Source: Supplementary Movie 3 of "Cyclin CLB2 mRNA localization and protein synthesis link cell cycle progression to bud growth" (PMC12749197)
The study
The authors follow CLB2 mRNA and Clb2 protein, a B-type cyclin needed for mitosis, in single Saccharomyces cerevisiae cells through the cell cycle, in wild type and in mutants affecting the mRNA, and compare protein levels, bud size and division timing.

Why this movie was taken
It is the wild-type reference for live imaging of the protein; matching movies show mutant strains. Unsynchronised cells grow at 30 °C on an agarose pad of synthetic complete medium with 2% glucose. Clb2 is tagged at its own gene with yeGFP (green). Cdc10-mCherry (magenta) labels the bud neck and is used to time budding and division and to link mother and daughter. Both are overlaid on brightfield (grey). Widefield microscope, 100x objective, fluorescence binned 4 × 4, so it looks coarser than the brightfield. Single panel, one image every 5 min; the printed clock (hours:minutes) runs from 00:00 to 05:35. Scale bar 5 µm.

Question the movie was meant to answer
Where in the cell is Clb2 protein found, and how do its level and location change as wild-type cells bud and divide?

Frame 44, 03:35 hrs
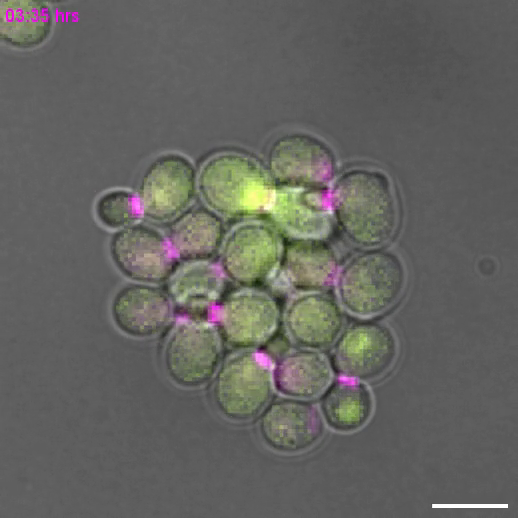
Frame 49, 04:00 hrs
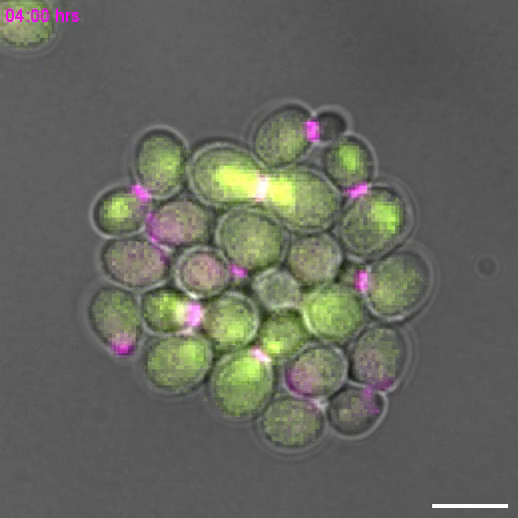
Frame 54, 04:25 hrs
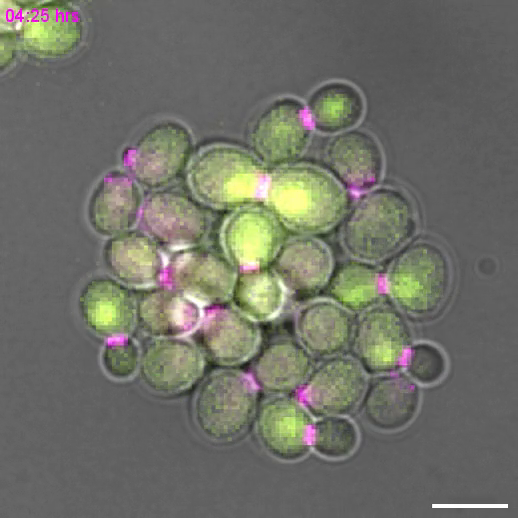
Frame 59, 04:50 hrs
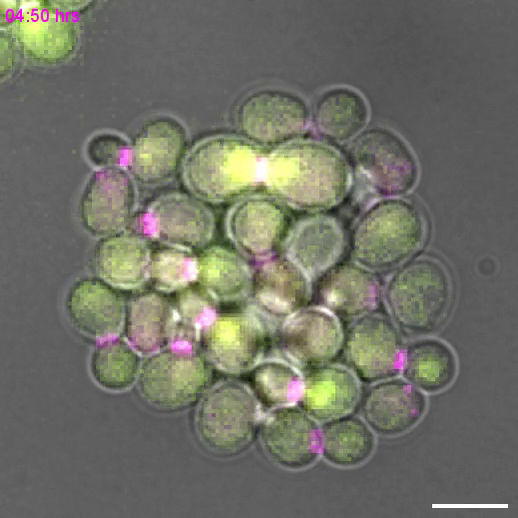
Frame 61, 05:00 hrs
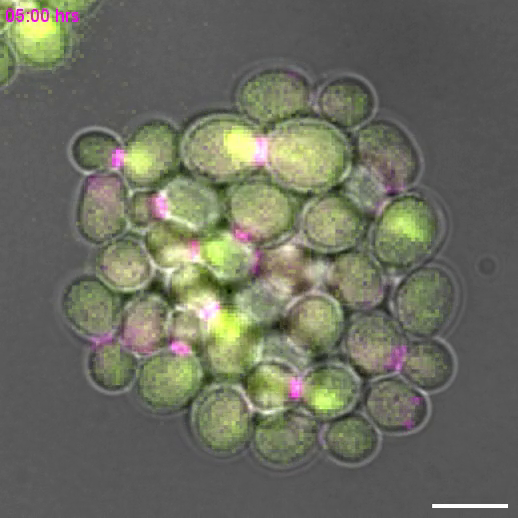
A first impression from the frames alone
A wild-type cell holds high Clb2 for about two hours while the Clb2 mass shifts across the neck, then completes separation and loss within about 10 min. Seen: Clb2 sits at the neck by 03:00. It is in both halves as a dumb-bell at 04:00-04:15, looks two-lobed with the brighter mass in the bud at 04:25, straddles the neck at 04:35-04:55, and lies mainly in the mother at 05:00. Two weaker patches lie at opposite cell ends at 05:05, and both are nearly gone by 05:10. Most neighbours lose Clb2 well under an hour after it becomes bright. Known: high Clb2 with no destruction fits restrained APC/C-Cdc20, and dynein can move an undivided nucleus through the neck in checkpoint-delayed cells. Inference: this is a reversible checkpoint block with a mobile nucleus, and exit runs at normal speed once released. A chromatin bridge or catenated chromosomes that keep the nucleus stretched at the neck would also give a lasting dumb-bell. The two-lobed 04:25 picture leaves open nuclei that had separated while Clb2 destruction failed.

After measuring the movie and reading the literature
Mitotic hold seen in mother, then one daughter
In one normal yeast family, a mother cell held its mitotic cyclin high for about an hour and the daughter then did so for over two hours; both finally divided at normal speed and the mother's next two divisions were ordinary, but the cause was not tested.

Not tested, and not testable on these files: whether the nucleus was undivided, which checkpoint acted, and whether anything was inherited. There is no DNA, spindle or securin marker, and only one lineage.

What is seen is solid. Of five mitoses measured the same way, two were long holds and three ordinary. The named cell, D, kept Clb2 above half-peak from 02:55 to 05:05, about 130 minutes; the three ordinary ones took 25-30 minutes. During the hold the bright mass sits beside the neck in the mother, spreads to both sides from about 03:45, is brighter in the bud at 04:25-04:30, lies across the neck again, and is mainly in the mother at 05:00. Five minutes later two patches lie at opposite cell ends, and by 05:15 the signal is gone. Clipping is heavy on the plateau, so times can be trusted but heights cannot.

The first reader missed that D came from a delayed mitosis. Its mother held Clb2 high for about 60 minutes, with the same steps: neck, brighter in the bud, back to the mother at 01:55, opposite ends at 02:00, loss at 02:05. The mother's next two mitoses looked ordinary, one measured and one judged by eye.

A reversible block before full separation is therefore supported in outline, because both holds ended in the ordinary order: separation, then loss. A lesion passed to one product is an attractive inference from a single transmission, and evidence counts against it. The two-lobed frames at 04:10 and 04:25-04:30 could be separated masses. The mother's recovery is odd if a broken bridge was shared: in engineered breakage both daughters arrest. Published wild-type lineages show no memory of cycle length. The mother's hour may be only the tail of normal variation, since some wild-type traces in the paper run to about 110 minutes. Light stress may contribute, although neighbours on the same dose were ordinary.

In two interpretable mutant movies no hold came near two hours; the ZIP movie could not be judged, and no second wild-type movie exists. The source paper's figure 5 shows a still from the end of the mother's slow mitosis without comment, and no plotted wild-type trace lasts as long as D's. The nearest known result is consecutive reversible long cycles in telomerase-lacking lineages. What remains new is one untreated wild-type pedigree with the cyclin in view, worth a search for more pairs in the authors' raw movies.

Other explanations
1. Stalled partial separation held by a chromatin bridge, catenanes or a dicentric (about 20%). For: long dumb-bell, lobes on both sides at 51 and 54-55. Against: the mass lies mainly on one side at 24 and 61 just before polar separation; M resumed at once, whereas broken bridges blocked both daughters in a check.
2. Spindle-checkpoint delay from aneuploidy or a kinetochore/spindle fault. Not separable from DNA damage here; part of the best explanation.
3. Two unrelated slow mitoses (about 20%). For: n=1 pedigree, wild-type lineages show no memory, and the paper's wild-type traces have a natural long tail to about 110 min, so M's 60 min hold may be only that tail. Against: the two longest holds are mother and daughter.
4. Light stress as sole trigger (about 10%). For: green every minute slowed growth. Against: 3 of 3 measured neighbours on the same dose were ordinary, and dose was low, 10% lamp, 200 ms, every 5 min.
5. Nuclei separated early and cyclin destruction failed (about 10%). For: lobes at 51 and 54-55. Against: later straddling and fresh polar separation at 62.
6. Morphogenesis delay (under 5%). Against: bud as large as the mother.
7. Focus or saturation creating the hold (under 3%). Against: neighbours rise and fall in the same frames. It could still create or exaggerate the lobes and the apparent shuttling.

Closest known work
Nearest opened: PMC4503340 (keyword passages). Same: consecutive, reversible long cycles in single yeast lineages, timed with Cdc10-mCherry, with memory needing Mec1 and explained by adaptation or repair. Differs: telomerase loss; no Clb2 or nuclear position; wild type shows no memory. Left as new: one untreated wild-type pedigree with Clb2 persistence and position visible.
PMC3280967 (keyword passages). Same: a chromosome fault in one mitosis, then G2 arrest in the next. Differs: engineered, both daughters arrest; here the first mitosis is slow and the mother resumes.
PMC11630823 (keyword passages). Same: reversible hold before anaphase. Differs: induced break, 12-15 h.
PMC13726689 (abstract in search only): broad spread of G2/M arrest lengths after damage, long ones with aberrant mitosis; here exit looked orderly.
PMC7718758 (abstract only): light dose slows yeast growth.
Dynein-driven nuclear traverses in arrested yeast are recalled, but two searches did not find that paper; a lead only, and it means the shuttling itself is probably known.

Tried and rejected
Global focus, bleaching or display drift as cause of the hold: rejected, 3 of 3 neighbours are ordinary in overlapping or nearby frames. Absolute run-length threshold across movies: not usable, autofluorescent stacked cells dominate and it gave runs of 24-28 frames in she3 and ZIP; local contrast worked for the main, she2 and she3 movies, not ZIP. Neck gap in kymograph as evidence for two nuclei: rejected, it is clipping by magenta. Plateau height as over-accumulation: rejected, saturated. Magenta haze after exit as a special event: the index rose from 1 at frame 40 to 34 at frame 60, before exit, but it also rose on to 65 at frame 68 while the colony's 95th percentile was 58, so D is at the top of the colony; large thick cells and loss of green may explain it, not tested. Exact bud emergence of D: not given, the bud is out of focus at first.

